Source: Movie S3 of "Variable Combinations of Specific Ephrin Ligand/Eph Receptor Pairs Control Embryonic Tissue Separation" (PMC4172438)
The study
The authors use early Xenopus gastrulae to ask how ectoderm and mesoderm stay apart, combining tissue explants, manipulation of ephrin, Eph and cadherin levels, and live imaging of contacts between dissociated cells.

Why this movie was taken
It tests the effect of raised cadherin, a cell-cell adhesion molecule, on contacts between cells of the two tissues. Dissociated cells were plated on fibronectin-coated glass. Mesoderm cells carry membrane-targeted Cherry (red) and ectoderm cells membrane-targeted GFP (green); both colours mark cell membranes, not cadherin. The movie caption can be read as cadherin overexpressed in mesoderm only, whereas the matching figure legend says C-cadherin was overexpressed in both tissues. Single panel, spinning disc confocal, 40x objective, two to three z planes merged. The methods give one image every 2 to 5 min and filming for 2 h; the exact interval and scale for this movie are not stated.

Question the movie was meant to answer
When cadherin is overexpressed, how do contacts between red and green cells, and the shapes of these cells, behave over time?

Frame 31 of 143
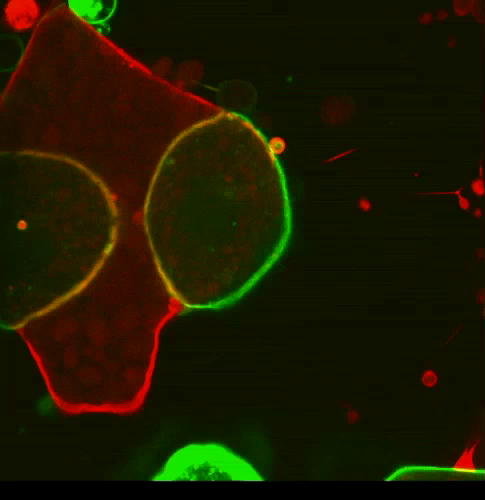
Cadherins on apposed membranes bind each other and link to cortical actin, so two cells can widen a shared contact if adhesion offsets cortical tension. Ectoderm and mesoderm of the Xenopus gastrula oppose this: in other work, ephrinBs on one tissue engage EphB receptors on the other and act through RhoA and Rac, so that cells pull apart and later reattach (PMC3046958). Raising cadherin tests whether stronger adhesion can override that repulsion in isolated cells on fibronectin; the movie's own opening title says that both ectoderm and mesoderm were injected with cadherin.

At this point adhesion is winning. One large mesoderm cell is stretched between two ectoderm cells and cups them, sharing roughly half the outline of the fully visible one. Along both contacts the Cherry and GFP membranes overlap without a resolvable gap, although neither label shows where cadherin sits. The ectoderm cells stay rounded and bulge into the mesoderm cell, which probably means their cortex is tenser or their pressure higher; single ectoderm cells measure stiffer than mesoderm cells (PMC5537356). The mesoderm cell's upper free edge runs nearly straight, as if under tension, while its lower end forms a blunt lobe. Cherry-labelled fragments and thin fibres nearby may be membrane left by mesoderm cells. A single frame cannot show whether these contacts are stable or between detachments.

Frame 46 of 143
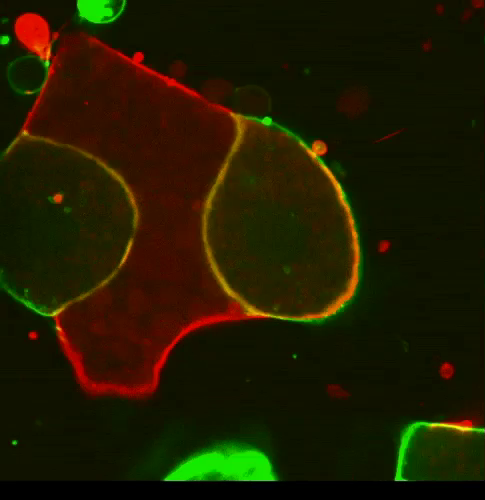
The contact withstands movement that could have broken it. The right-hand ectoderm cell shifts outward by about a third of its width while its partner holds its place, so the mesoderm bridge between them more than doubles in width. Yet the membranes stay apposed, and the mesoderm's lower free edge is drawn into a concave arc running tangentially onto the ectoderm cell. In frank repulsion the junction would peel and both cells round up; here adhesion probably transmits pull between them, through cadherin linked to actomyosin. The upper part of the contact now bends the other way, so the ectoderm bulges less, perhaps because tension has shifted between the cells.

Cherry has also spread from a small patch along most of the ectoderm's outer margin, just inside its GFP outline. A thin mesoderm sheet may be creeping over or under the ectoderm cell; merged planes cannot exclude membrane transfer. Although the earlier note could not judge stability, this contact has now persisted through considerable remodelling.

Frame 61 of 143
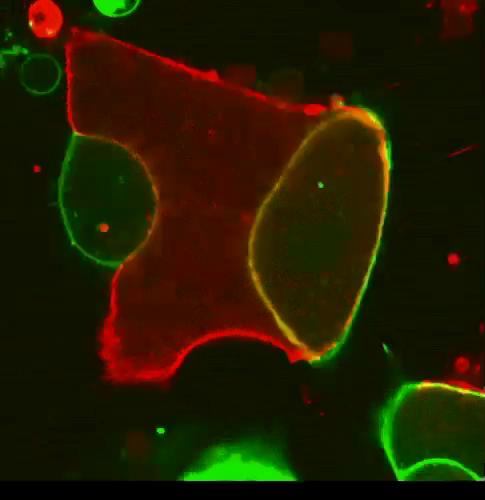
The two contacts now diverge: the mesoderm gains apposed membrane on its right partner while losing it on its left. On the right, the contact lengthens by a quarter to a third and the ectoderm cell is drawn out along it, becoming taller and narrower. Adhesion probably lowers the cost of extending this interface, while the mesoderm pulls on its ends; its lower free edge now arches between the lobe and the ectoderm's lower tip, as if anchored at both.

The left ectoderm cell's free margin became scalloped, perhaps by blebbing, which isolated ectoderm cells characteristically do (PMC5537356), then smoothed as its visible profile shrank to little more than half. Its contact shortened by about a third, yet no gap opened. Rounding up before division, cortical contraction or movement out of the imaged planes could explain this, so it is not clear evidence of repulsion.

Cherry on the right cell's outer margin has shifted toward the upper shoulder, joining the mesoderm edge, and thinned midway. That favours a mobile mesoderm sheet over static membrane deposits, without proving it. The lobe's frayed edge suggests renewed protrusion, though retraction is possible.

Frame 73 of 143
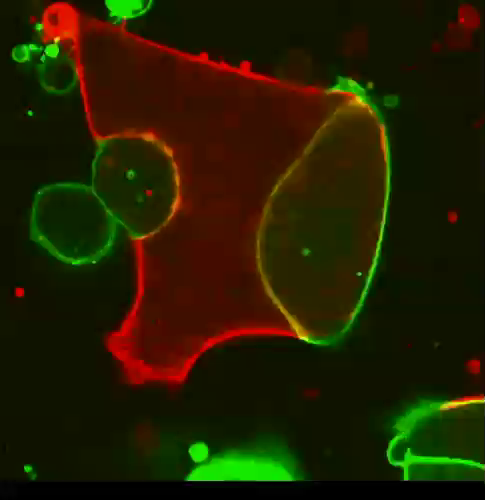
The mesoderm keeps both ectoderm partners, even though the left one now lies beside a second GFP-outlined body. The two share a flattened interface, each is smaller than the original cell, and only the inner one touches mesoderm. Division is a likely explanation, since early gastrula cells still cycle and the shrinking profile seen just before fits a cell rounding up for mitosis. But the change comes in one step with no furrow seen, so a large bleb or a cell arriving from outside the imaged planes remains possible. The mesoderm cups over half of the inner body, with bright Cherry along that contact and no visible gap, so adhesion there seems to survive the reorganisation.

On the right, the long contact persists, but Cherry has faded from the lower outer margin and the mesoderm no longer extends to the ectoderm's lower tip. This favours a thin mesoderm sheet withdrawing over stable membrane transfer. The ectoderm raises a ruffled or blebbing GFP protrusion at its upper shoulder, so it too is active. Local retraction continues without cell separation.

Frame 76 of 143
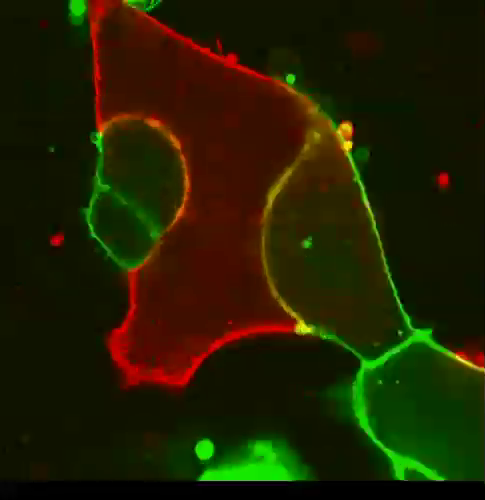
The right ectoderm cell has gained an ectoderm neighbour without giving up the mesoderm. The two ectoderm cells, apart before, now share a short, straight GFP junction. The original cell is drawn out toward it and its free margin is taut, so the new junction probably bears load. The mesoderm contact shortens from its upper end but shows no gap, and its lower end stays pinned at a bright spot where both labels overlap. Adhesion between like cells therefore does not displace adhesion across tissues here. The neighbour also bears its own overlap with Cherry-labelled membrane along its far upper margin, as it has since the first images. This may be another mesoderm cell at the edge of view, so the cross-tissue contact is probably not peculiar to one cell.

On the left, the two ectoderm bodies have compacted into one shared outline that bears short spikes, and the second now also borders the mesoderm. The persisting partition weakens the bleb idea and favours two cells, probably daughters reflattening after division. Cherry has thinned along the right cell's outer margin, remaining as a faint trace on its upper half, in keeping with a withdrawing mesoderm sheet. All this appears in one step, so its order is unknown.

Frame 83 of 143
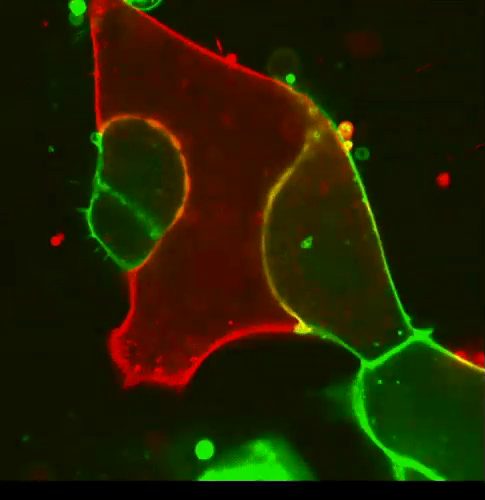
The cells do not visibly change: every contact, free edge and cell corner keeps its position, and so do the loose membrane fragments around them. That is too still for living, protrusive cells, so the movie is probably holding one acquired image while compression clears. The stillness therefore adds no evidence that the contacts are stable, and the one-step changes noted earlier may simply be jumps between held images.

The clearer detail does refine the state of the cells. The GFP partition between the two left ectoderm bodies runs from their free margin to the mesoderm contact, which favours two separate cells. The outer one bears short GFP spikes only on its free surface, probably filopodia or retraction fibres. Cherry spots inside the mesoderm's lower lobe may be vesicles or small membrane folds. The thin Cherry trace on the upper half of the right ectoderm cell's outer margin is confirmed, so mesoderm sheet or transferred membrane may remain there.

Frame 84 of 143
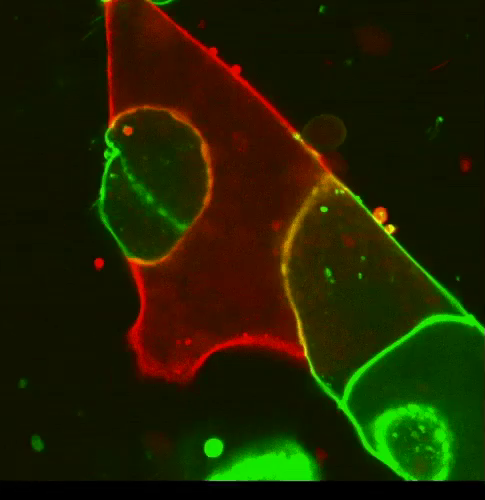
The ectoderm pair on the right is compacting: their shared junction more than doubles in length and bows into the first cell. The deep notches beside it flatten, so the free margins now run almost continuously from mesoderm across both ectoderm cells. Cadherin bonds with actomyosin relaxing along the junction probably let it spread, while tension along the free edges smooths the outline; GFP alone cannot show this.

The mesoderm contact also remodels, shortening by roughly a tenth and straightening, yet no gap opens. The bright spot once at its lower end is gone, so that pinning was temporary. On the left, the outer ectoderm cell gains mesoderm contact as the pair rounds into one smooth oval and its surface spikes largely disappear, while the partition persists. A Cherry spot lies within the inner cell's outline, much like one seen inside the undivided cell in the early images. It could be internalised mesoderm membrane, since Eph-ephrin signalling can transfer membrane patches between cells (PMC6781437), or material above it. The GFP ring in the second right-hand cell is unexplained, possibly an overlapping cell. The whole change arrives in one image step, so its order is unresolved.

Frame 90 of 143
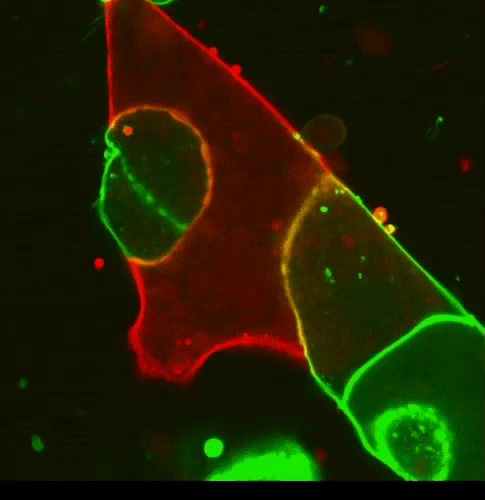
The cells show no visible change: the contacts, free edges, GFP partition and even loose membrane fragments all keep their positions. As in the earlier still stretch, this is probably one acquired image being held, so it adds no evidence about how long the contacts last.

The held image does bear on where the mesoderm membrane lies. A faint Cherry haze fills the first right-hand ectoderm cell but is weak or absent in its ectoderm neighbour and in the left pair. Mesoderm may therefore extend as a thin sheet over or under that one cell, or the contact may slope through the merged planes; Cherry membrane taken up by the cell is also possible. On the left, the partition is patchy and ends at small GFP-lined blebs on the free surface, so the junction between the probable daughters may still be maturing or may lie obliquely. At least one fine spike persists on the outer cell, so its surface is not fully smooth.

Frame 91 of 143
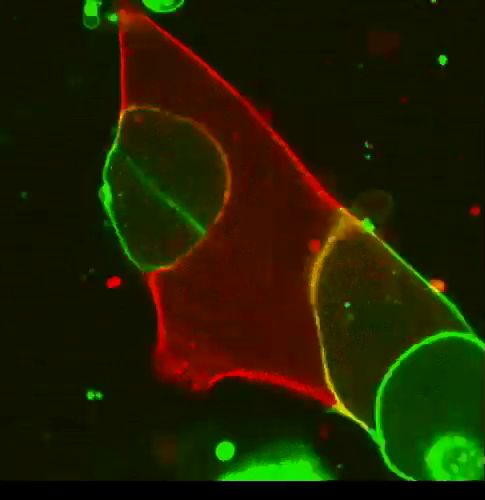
The mesoderm regains ground on the right ectoderm cell. Its lower corner now meets the ectoderm at a spur where both labels overlap, and Cherry continues along the ectoderm's lower free margin almost to the ectoderm-ectoderm junction, where GFP stood alone before. A mesoderm sheet has probably spread along this edge, helped by cadherin adhesion, though GFP tethers or merged planes could add to the overlap. The contact also lengthens slightly without a gap, so the withdrawal noted earlier was reversible.

The second right-hand ectoderm cell now bulges roundly into the first, and their junction is no longer growing, so the neighbour's cortical tension or pressure may have risen. The left pair keeps spreading, its profile growing by about a sixth. The blebs at the partition's free end are gone, although a bump remains on the outer surface, and the partition has straightened, in keeping with a maturing junction; its upper end still fades before the free margin. The mesoderm's lower lobe becomes smaller and diffuse, probably through retraction or lifting out of focus. The group also shifts as a whole, which may be partly drift.

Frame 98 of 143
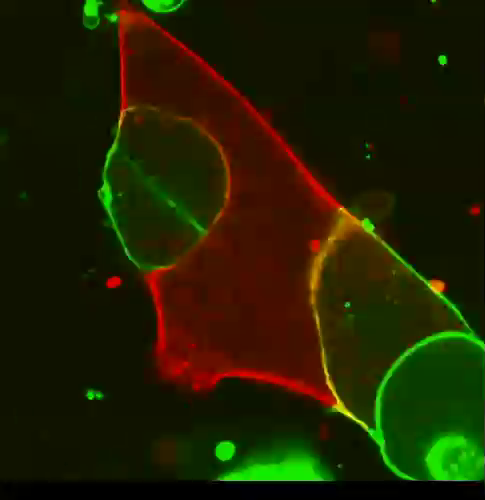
The cells do not visibly change. The mesoderm keeps both ectoderm contacts, and its taut free edges, the spur at its lower corner and the loose membrane fragments all hold position. The slight softening of the partition and the faint membrane haze comes from compression, so this is probably one acquired image being held again, and it adds no time to the contact's proven lifetime.

The held image does suggest that the right-hand contact is not uniform. Its upper half is a broad, diffuse band where Cherry and GFP overlap, widening into a patch at the shoulder, whereas its lower half is a thin, sharp line. The two cells probably overlap obliquely above, perhaps with mesoderm lapping over or under the ectoderm, and meet more nearly upright below. Merged planes would broaden a sloping contact in this way, so the thicker band need not mean stronger adhesion or more cadherin.

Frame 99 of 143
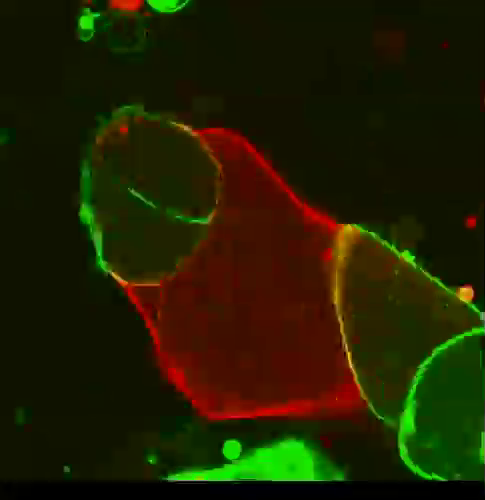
The mesoderm cell loses its long upper arm and gathers into a more compact body, yet it still holds both partners. Its tip, previously reaching the GFP-labelled material above, now lies about level with the top of the left ectoderm pair. An anchor to fibronectin or to that material probably gave way, letting the tensed cortex recoil, although active retraction is possible. The lower body fills out as the lobe disappears and its edge straightens, in keeping with cytoplasm being pushed there. The round Cherry body near the old tip is probably not membrane left by the recoil, because one lay beside the arm, in the same group of GFP-labelled bodies, from the first images.

On the left, the mesoderm uncovers the inner ectoderm cell's upper surface, which becomes a mostly smooth GFP-lined margin with Cherry along the part nearest the mesoderm, while it advances slightly around the outer cell's lower end. The contact shortens by about a fifth without a visible gap, so this is local unzipping rather than separation. On the right, the long contact persists, but the spur is gone and Cherry thins below the mesoderm corner, so that last advance was also temporary. All this comes in one image step, so whether anchor release or contraction came first is unknown.

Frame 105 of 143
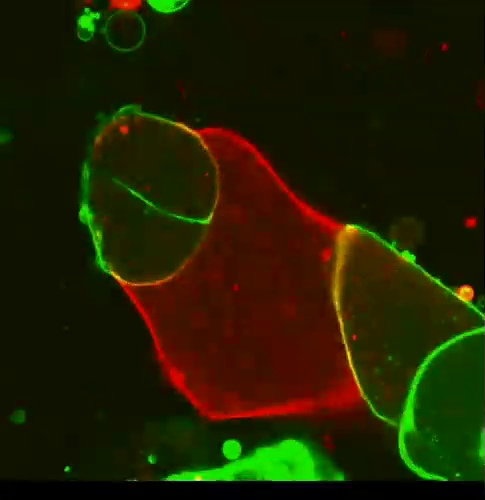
The cells do not visibly change: mesoderm and ectoderm keep the same outlines and contacts, so this is probably one acquired image held while compression clears, adding no proven contact time.

The clearer detail shows how completely adhesion survived the mesoderm's recoil. The left contact is a smooth, unbroken curve cupping both probable daughters, with Cherry and GFP overlapping throughout. Cherry also continues along the inner cell's upper margin beyond the mesoderm's edge. A thin mesoderm sheet or membrane left during the retreat could explain that trace, so the surface may not be fully uncovered. Small GFP blebs or spikes remain on the pair's outer free side, whereas the contact side is smooth, perhaps because adhesion steadies the cortex there.

A small Cherry spot lies inside the right ectoderm cell near the contact. It may be internalised mesoderm membrane, since Eph-ephrin signalling can transfer membrane patches between cells (PMC6781437), or membrane lying above or below.

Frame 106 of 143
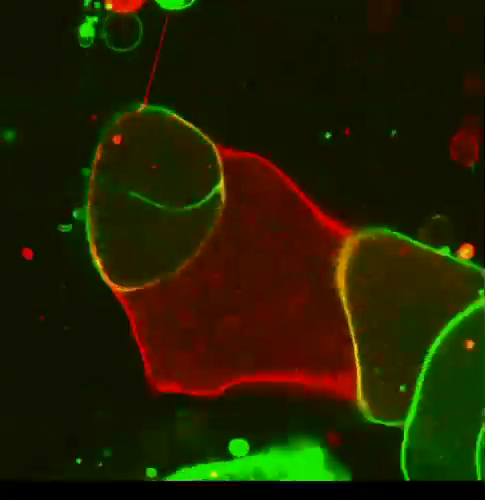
The mesoderm pulls in part of its free edge but keeps both partners, while its membrane appears farther around the left ectoderm pair. Its lower border retracts and becomes stepped, and its lower corner shifts toward that pair, probably through uneven cortical contraction or release from fibronectin. No gap opens at either contact.

Cherry now follows much of the pair's outer margin, which was mostly GFP alone. The thickened, bumpy GFP surface there has smoothed, leaving at least one GFP-lined loop attached and a fragment just outside. A spreading mesoderm sheet could have smoothed this margin, although merged planes cannot exclude membrane transfer. The partition bows and its mesoderm end moves upward, so the tension balance between the probable daughters has shifted.

A straight Cherry thread joins the pair's top to the material above. It is probably a taut mesoderm tether left by the earlier arm, supporting anchorage there, though it may only now have entered focus. On the right, ectoderm cells keep their junction, which bows less.

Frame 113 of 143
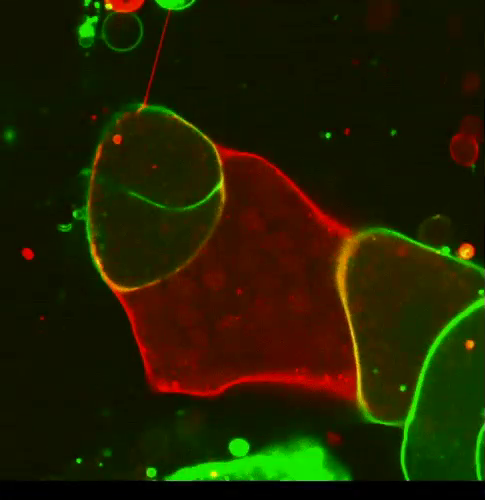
The cells do not visibly change: both mesoderm contacts, the stepped lower edge and the taut thread keep their positions, so this is probably one acquired image held again, adding no proven contact time.

The clearer detail bears on the mesoderm's free border. Toward the right ectoderm cell, its lower edge broadens from a sharp line into a diffuse Cherry band dotted with small spots. This border probably slopes or thins into a sheet there, and the spots could be membrane folds or vesicles gathered as it retracted. Dim round patches and a few bright spots within the body may be internal membrane compartments or folds of the surface against the glass; membrane Cherry cannot distinguish them.

On the left pair's outer margin, Cherry is patchy and partly lies inside the GFP outline, so any mesoderm covering may be incomplete. At least one GFP-lined loop still touches that margin, so this ectoderm surface is not fully smooth.

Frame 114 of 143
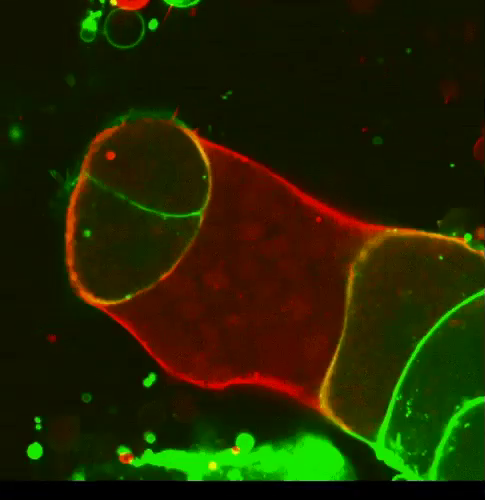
The mesoderm and its partners draw into a more compact, continuous group, the opposite of what repulsion would produce. Both mesoderm contacts lengthen slightly, by somewhat under a tenth, with no visible gap. The mesoderm's shoulder and lower corner flatten, so its free edges now run almost tangentially onto the ectoderm on both sides. Adhesion probably lowers tension along the contacts while actomyosin shortens the free edges. The right contact also tilts as its lower end is drawn toward the mesoderm.

Cherry now forms a thick, nearly continuous band around the left pair's outer margin and follows the right cell's upper margin, which was mostly GFP alone. This renewed spread favours thin mesoderm sheets wrapping both partners, though transferred membrane remains possible. Most of the long thread is gone. A stub at its upper end still lies on the old line, but the short Cherry spike on the pair stands away from the thread's former foot, so the two need not be ends of one broken tether; the thread may have left focus instead.

The left partition straightens and now reaches the outer margin, supporting two separate cells. The right ectoderm cells keep their junction, which flattens as they shift. All this comes in one image step.

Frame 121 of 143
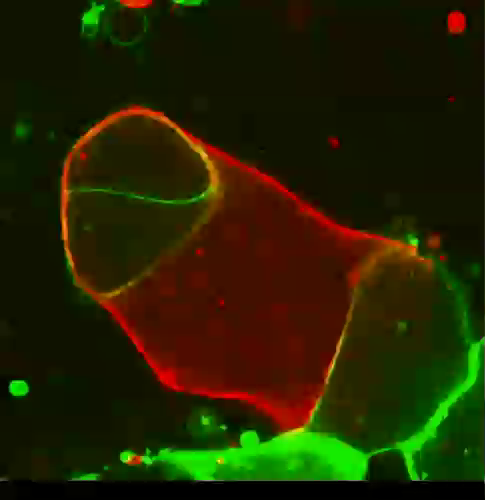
The mesoderm gains a third ectoderm contact while keeping its first two. Its lower corner extends down to the bright GFP-labelled body, probably an ectoderm cell, that lay across a gap before; the labels overlap where they meet, though merged planes could exaggerate this. That body has changed too: once a blurred dome, it has flattened and broadened, so both sides may have closed the gap. The right ectoderm cell also meets it, leaving a small dark space beside its neighbour. The mesoderm contact straightens without a gap, as if pulled taut.

The right cell draws its far end, previously outside the view, back into it, and rounds up as its visible junction with the neighbour shortens by at least a quarter and stops bowing inward. The neighbour has probably shifted or lost pressure, so here like-cell adhesion yields while the cross-tissue contact holds.

Cherry now closes over the top of the left pair, making a nearly complete ring that strengthens the case for wrapping mesoderm sheets. On the right cell's upper margin it reaches less far. The left pair now points into the mesoderm where its partition ends, suggesting that the mesoderm pulls there or the ectoderm pushes out. The order is unresolved.

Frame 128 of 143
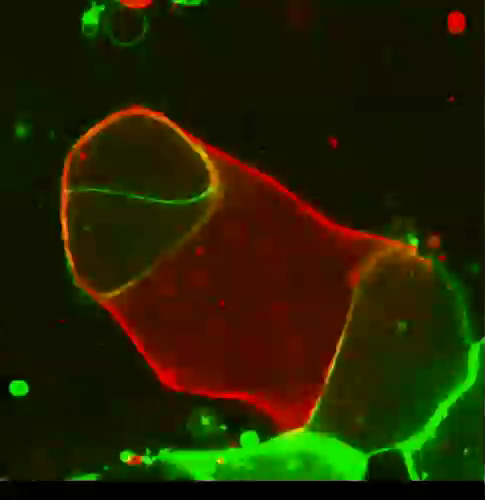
The cells do not visibly change: the mesoderm keeps both ectoderm partners and its new foothold on the GFP-bright body below, and even the loose membrane fragments stay put. This is probably one acquired image held again, so it does not show that the third contact lasts.

The held image does caution against reading junction strength from brightness. The right ectoderm cell has a dim free margin, yet its junction with its neighbour is thick and intense, whereas the left pair's partition is thin and faint. The neighbour probably carries more GFP, or the junction slopes through the merged planes; neither would mean more cadherin. Glare from the lower body could likewise exaggerate overlap at the mesoderm's tip. The mesoderm's border there is concave and broadens into a diffuse Cherry wedge, which suggests a thin, stretched process reaching that body, probably under tension, rather than a broad, cupped contact like the one on the left pair.

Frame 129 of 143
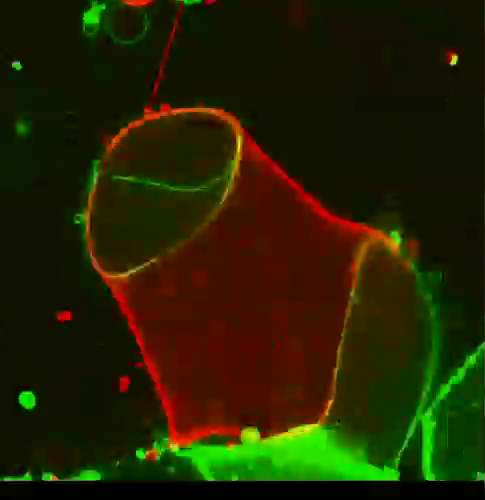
The mesoderm strengthens its hold on the GFP-bright body below. Its lower left corner drops across the gap to make a second foothold, and the first, near the right ectoderm cell, widens into a band where both labels overlap. A small arch remains between them, so the border is probably zippering down as adhesion outweighs edge tension. The last note's thin process was at most transient.

Both older contacts hold without a gap, although the left pair tilts and shifts toward the mesoderm's right partner and the mesoderm's upper edge becomes more concave, as if contracting. By contrast, the right ectoderm cell narrows and peels from its ectoderm neighbour, leaving a deep notch and only a short contact low down. Cross-tissue contacts thus outlast a like-cell one here, perhaps because of how pull is distributed.

A straight Cherry thread again joins the left pair's top to the material above, along nearly the same line as before, so the earlier tether probably only left focus. The partition still divides the pair, bending where it joins the mesoderm contact.

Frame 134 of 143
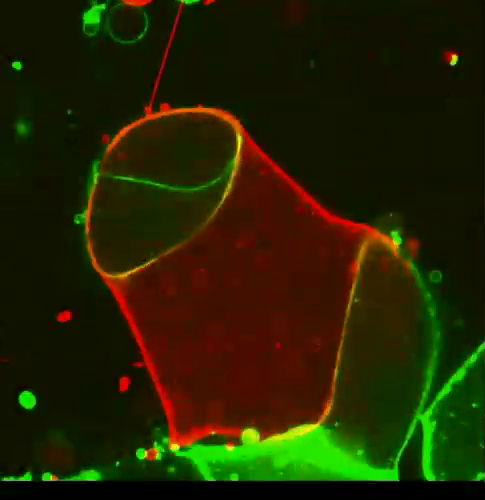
The cells do not visibly change: the mesoderm keeps its older contacts and both footholds on the GFP-bright body, and loose fragments hold still too. This is probably one acquired image held while compression clears, so it adds no proven contact time and does not show the small arch zippering closed.

The clearer detail shows the left pair's partition running from the outer margin to the mesoderm contact, so two separate cells remain likely. Their contact with mesoderm is also one unbroken curve.

The right ectoderm cell touches its ectoderm neighbour almost at a point, with a dark triangular space below, so that like-cell junction is nearly lost while the cross-tissue contact stays long. At the arch's right end sits a round GFP-labelled body, probably the one seen beside or on the lower body in every image since frame 69. The mesoderm border has now come down against it, so Cherry overlaps it. It may be a bleb or membrane fragment caught in the contact, perhaps obstructing closure.

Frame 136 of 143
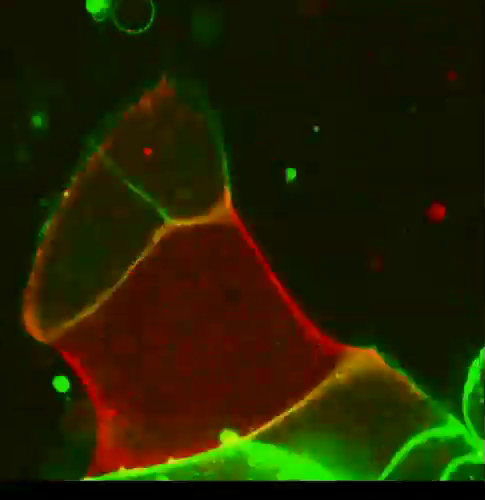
The mesoderm appears to finish zippering onto the GFP-bright body below: the arch has closed, and one nearly continuous border with patchy label overlap replaces the two footholds. The round body remains beside this contact, so it did not prevent closure as I had suggested.

Both older contacts survive. The left pair spreads upward and outward, its blurred upper margin losing most Cherry on one side. This suggests that the mesoderm sheet withdrew or left focus. The thread is gone, and a frayed Cherry point remains at the pair's tip, perhaps from a detached or shortened tether. The partition straightens and meets the mesoderm at a corner pointing into the pair, as if tension along it pulls the contact; earlier, the corner pointed into the mesoderm.

The right ectoderm cell flattens toward its ectoderm neighbours, apparently regaining like-cell contact, although the crowded GFP borders are hard to trace. Its mesoderm contact tilts and shortens by about a quarter, with no visible gap. All this comes in one image step.

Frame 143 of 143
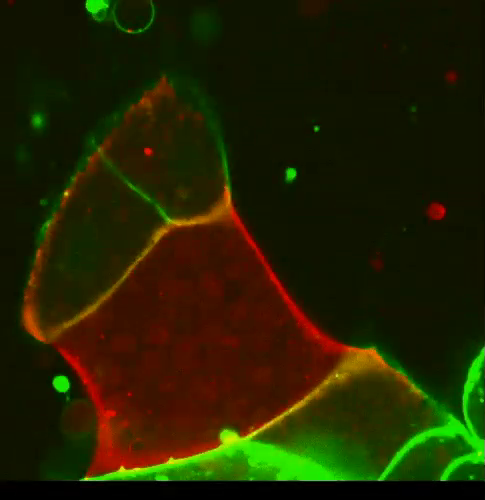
The cells do not visibly change: the mesoderm keeps its contacts with the left pair, the right ectoderm cell and the GFP-bright body below. This is probably one acquired image held to the end, so it adds no proven contact time.

The clearer detail shows that the Cherry along the upper left ectoderm cell is serrated on its outer side and breaks into spots near the tip, as a thin mesoderm sheet ending in small spikes, or partly withdrawn, would look. The opposite margin remains diffuse GFP with little Cherry, so its blur was not just compression; that surface probably slopes out of the imaged planes.

Across the movie, the original cross-tissue contacts lengthened, shortened and tilted, but no distinct image showed them separated. In the authors' wild-type recording (Movie S1), by contrast, ectoderm pulls away from mesoderm within the filming and leaves dark gaps crossed by thin mesoderm fibres, while like-cell contacts hold. That fits raised cadherin outweighing ephrin-Eph repulsion, with actomyosin still reshaping the cells. Brief detachments between images remain possible, and one group of cells set against one wild-type recording cannot settle the cause.

